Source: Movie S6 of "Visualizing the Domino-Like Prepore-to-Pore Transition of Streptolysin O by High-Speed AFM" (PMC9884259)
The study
The author images streptolysin O, a pore-forming toxin of Streptococcus pyogenes, on a mica-supported DOPC/cholesterol (4:6) membrane. The toxin forms arc- or ring-shaped oligomers, known from earlier work to exist in a taller prepore state (about 10-12 nm) and a lower, membrane-inserted pore state (about 6-8 nm).

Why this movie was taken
It belongs to the force experiments. Oligomers mix wild-type and mutant subunits 8:2; in the mutant, an introduced disulfide bond between domains 2 and 3 prevents insertion. Toxin was added (1.2 µM) and unattached protein washed away. During imaging, the cantilever tip presses briefly (about 25-100 pN) on a chosen spot of about 100 nm². There is no fluorescent marker: the colour scale shows height, brighter being taller. Single panel, 120 × 120 nm, 200 ms per frame, printed clock 0 to 1.4 s, scale bar 30 nm. The visible labels do not mark where or when force is applied.

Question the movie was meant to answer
Does a brief local push change the height of a mixed ring, and if so, where and how quickly?

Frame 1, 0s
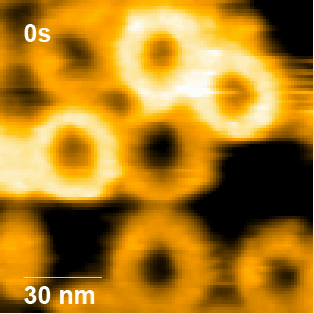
Streptolysin O monomers bind cholesterol in the membrane and join side by side into arcs and rings. From earlier work, the ring first stands upright as a prepore. Domain 2 then collapses, lowering the ring by a few nanometres, while helical bundles in domain 3 unfold into β-hairpins that pierce the bilayer as a barrel. Here about one subunit in five, on average, carries a disulfide tying domain 2 to domain 3. That lock should hold back its own hairpins, and perhaps its neighbours' if subunits move cooperatively. The experiment asks whether a small push can supply the missing drive for collapse, and whether the change stays local or spreads around the ring.

At this moment both height states coexist. Three complete rings, two of them touching and one apart beside another tall assembly, stand well above their neighbours and are probably prepores. The surrounding lower rings fit the inserted pore state, although height alone cannot prove that a barrel has formed. The lower rings' centres also read deeper, as expected of open lumens, but a tip reaching poorly into tall rings could add to that difference. Each tall ring is fairly even in height around its circumference, so none shows a partial collapse yet. The lowest areas between rings are probably exposed membrane.

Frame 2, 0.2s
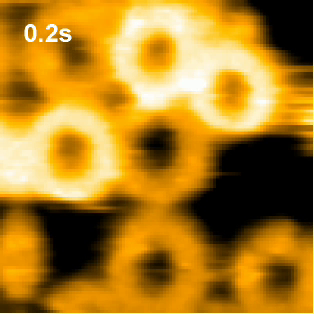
No ring changes state over this first 200 ms. All three tall rings keep their full height around the whole circumference, and the lower rings stay low, so the probable prepores are at least metastable under ordinary imaging contact on this short timescale. That fits an energy barrier to domain 2 collapse, which the disulfide-locked subunits probably raise, although one quiet interval cannot separate their effect from the normal waiting time of wild-type subunits. It also gives a short baseline for judging any later drop in height.

The rings keep their neighbours, and the slight shift they share is stage drift, not toxin sliding in the membrane. Line-to-line flicker persists at the outer side of the right-hand ring of the touching pair. It could come from a loosely held, mobile assembly or from the tip tracking poorly past a tall edge, so it is not evidence of insertion.

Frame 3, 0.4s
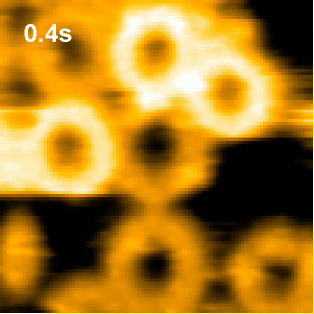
The three tall rings remain in their probable prepore state for a second 200 ms interval. Each is still closed and tall around its circumference, with no sector dropped to the height of the surrounding lower rings, which stay low themselves. No height image so far shows a pressed spot, so the more likely reading is that the barrier to domain 2 collapse is holding under ordinary imaging contact, before any push.

The one notable difference is in the tall assembly beside the isolated ring, where a high ridge now borders a small lower pocket. Because the ridge begins abruptly along a scan line, a loosely held oligomer may have shifted while the tip passed, or drift and unstable tip contact may have produced it. It is not a return from pore to prepore. The isolated ring's straight-cut outer edge has the same scan-line character and was already partly present, so it is not evidence of insertion.

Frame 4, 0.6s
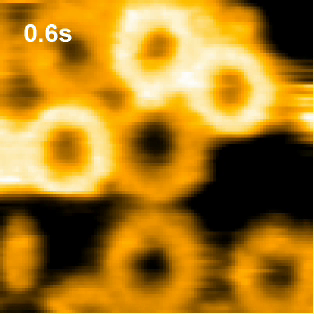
The three tall rings are still closed and in their probable prepore state after 600 ms. No sector has fallen to the height of the lower rings, and none of those has risen. With no pressed spot in the height images so far, this is probably the rings' behaviour under ordinary imaging contact. Wild-type subunits make up most of the mixture on average, so the continued standstill fits a shared barrier in which locked subunits hold back their neighbours, but it cannot show that directly.

The upper ring of the touching pair has a slightly narrower, skewed lumen while its rim stays tall. That could be slight flexing of the upright subunits or uneven tip contact, and it is not insertion.

The ridge and pocket beside the isolated ring have gone, so they were transient and are best not counted as a structural change. Streaks beyond the right-hand ring persist and now include a taller patch, probably a mobile oligomer or unstable tip tracking there.

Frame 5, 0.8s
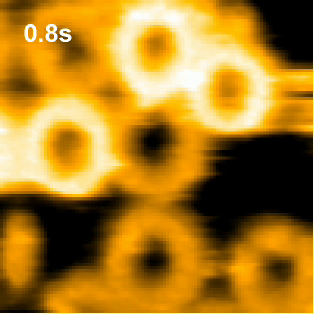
The three tall rings are still in their probable prepore state at 800 ms: each rim remains closed and high all the way round, and the lower rings have not risen. In the upper ring of the touching pair, the lumen has become rounder again, so its skew in the last frame was reversible, either slight flexing of the upright subunits or uneven tip contact, and not an early step toward insertion.

The touching pair is highest where the two rims meet, as it has been from the start. Crowded subunits or the tip riding over two adjacent walls could explain that. The taller patch beyond the right-hand ring has gone while the streaks there persist, which again suggests something loosely held or poor tracking. The short spur on the isolated ring is only a few scan lines thick and the central low ring's edge is frayed line by line, so neither shows a subunit changing state.

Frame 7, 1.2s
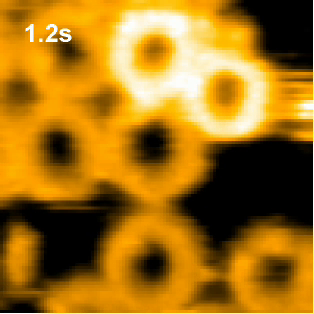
The isolated ring is pressed and collapses. At 1.0 s one patch of about 120 nm² reads far lower than everything else, close to the intended contact area, and it lies over and just beyond the ring's outer wall on the side facing the central low ring; this is almost certainly the push. By 1.2 s the ring has dropped from its probable prepore height to that of the lower rings around its whole circumference. It remains closed, so its subunits went down rather than detaching, and its lumen now reads as deep as its neighbours', as expected if domain 2 folded down and the hairpins inserted.

The contact covered only part of the wall, so if it was the trigger, the collapse spread through subunit contacts to the unpressed side, probably carrying locked subunits down. The tall assembly abutting the far side dropped too, although no press mark falls on it, which suggests mechanical coupling or a single joined oligomer. The touching pair stayed tall, so a general rise in imaging force is unlikely.

The ring was tall at 0.8 s, so the drop took less than 400 ms, or about 200 ms or less if the push began it. The rest of the 1.0 s image is saturated, so no half-collapsed stage or direction of spread can be read, and a coincident spontaneous collapse is not strictly excluded.

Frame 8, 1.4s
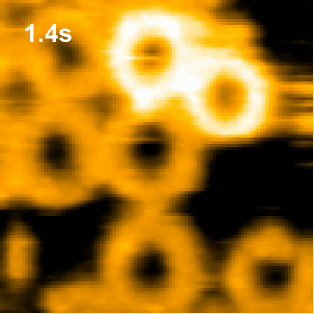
The collapsed ring holds its lower height for another 200 ms, with its rim closed and no sector rebounding. This makes brief elastic squashing by the tip unlikely and fits a lasting conformational change, probably domain 2 folding down. Staying low does not by itself show insertion: in the related toxin perfringolysin O, disulfide-locked prepores pressed by a tip also stay low after the force is removed (PMC4714976). Free wild-type hairpins probably did enter the bilayer here, but height cannot show how many of them, or whether any locked subunits, crossed.

The adjoining assembly stays low too. The touching pair is still tall around both rims, so the barrier holds there. That pair was not pressed and is separated from the collapsed ring by low material, so its stability shows that the change remained local but does not test whether collapse can cross a direct contact between tall oligomers. The lower-right ring's lumen now reads deeper while its rim stays low. Better tip access could explain that, so it is not clear evidence of a newly opened pore. The lines crossing two other lumens are tracking errors.

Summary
Streptolysin O subunits bind membrane cholesterol and join into arcs and rings. Earlier work shows that an upright prepore lowers as domain 2 collapses, and domain 3 hairpins then enter the bilayer to form a pore. Disulfide-locked subunits, about one in five on average, should oppose this step; in the related toxin suilysin, an equal share of locked subunits greatly impairs the wild type (PMC4381977).

At 0 s, three tall rings, probably prepores, stood among lower oligomers that fit the pore state. From 0 to 0.8 s all three stayed tall and closed with no sign of a push; brief irregularities were reversible or attributable to scanning. At 1.0 s a low patch of about 120 nm², almost certainly the pressed spot, lay over the isolated ring's outer wall, on the side facing the central low ring. By 1.2 s that ring had dropped to the height of the low rings around its whole circumference, and so had the tall assembly abutting its far side. The touching pair stayed tall. At 1.4 s the collapsed ring was still low and closed, arguing against elastic squashing. Contacts between subunits probably carried the change from the pressed part to the rest of the ring, perhaps with its locked members.

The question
Yes, very probably. A push on part of one ring was followed by loss of height around that whole ring. The ring was tall at 0.8 s, was pressed at 1.0 s, and was low at 1.2 and 1.4 s, so the drop took under 400 ms, or about 200 ms or less if the push began it, and lasted at least 200 ms. The change is confined to the pressed ring and the assembly beside it; the unpressed touching pair is an internal control against a general change in imaging force. A single coincident collapse is not strictly excluded, but the match in place and time makes it unlikely. The 1.0 s image is saturated outside the pressed spot, so direction and speed of spread are unresolved here; in a companion movie of the same mixture, a pressed ring was low in part at 200 ms and fully low 200 ms later. Height cannot show whether every hairpin inserted or whether this ring contained locked subunits, and persistence is no proof of insertion, because pressed, locked perfringolysin O prepores also stay low (PMC4714976).

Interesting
1. The adjoining tall assembly lowered in the same interval as the pressed ring, although the press mark lies on the opposite side of that ring. Collapse might cross some contacts between oligomers, or the two may be one joined oligomer. In the companion movie a tall ring touching the pressed one stayed tall, so crossing is not automatic. Confidence: high for the paired drop, low for coupling. Test: press one partner of many touching and separated pairs, with the site recorded.

2. Low oligomers bordered the tall rings from the start without visibly triggering collapse. Neighbouring pores may be poor seeds, with cooperativity needing the interface within a ring. Confidence: moderate, given only 1.4 s. Test: compare waiting times for unpressed prepores with and without low neighbours.

3. After collapse, the pressed ring's lumen centre lies about 36 nm from that of the central low ring, against 33 to 34 nm in every earlier readable frame. The ring may be pushed aside as it widens: suilysin rings expand by 8% on insertion (PMC4381977), which would account for roughly 1 nm. The tip may also trace a lower wall differently. Confidence: moderate for the displacement, low for its cause. Test: track lumen centres over many collapses, scanning in both directions.

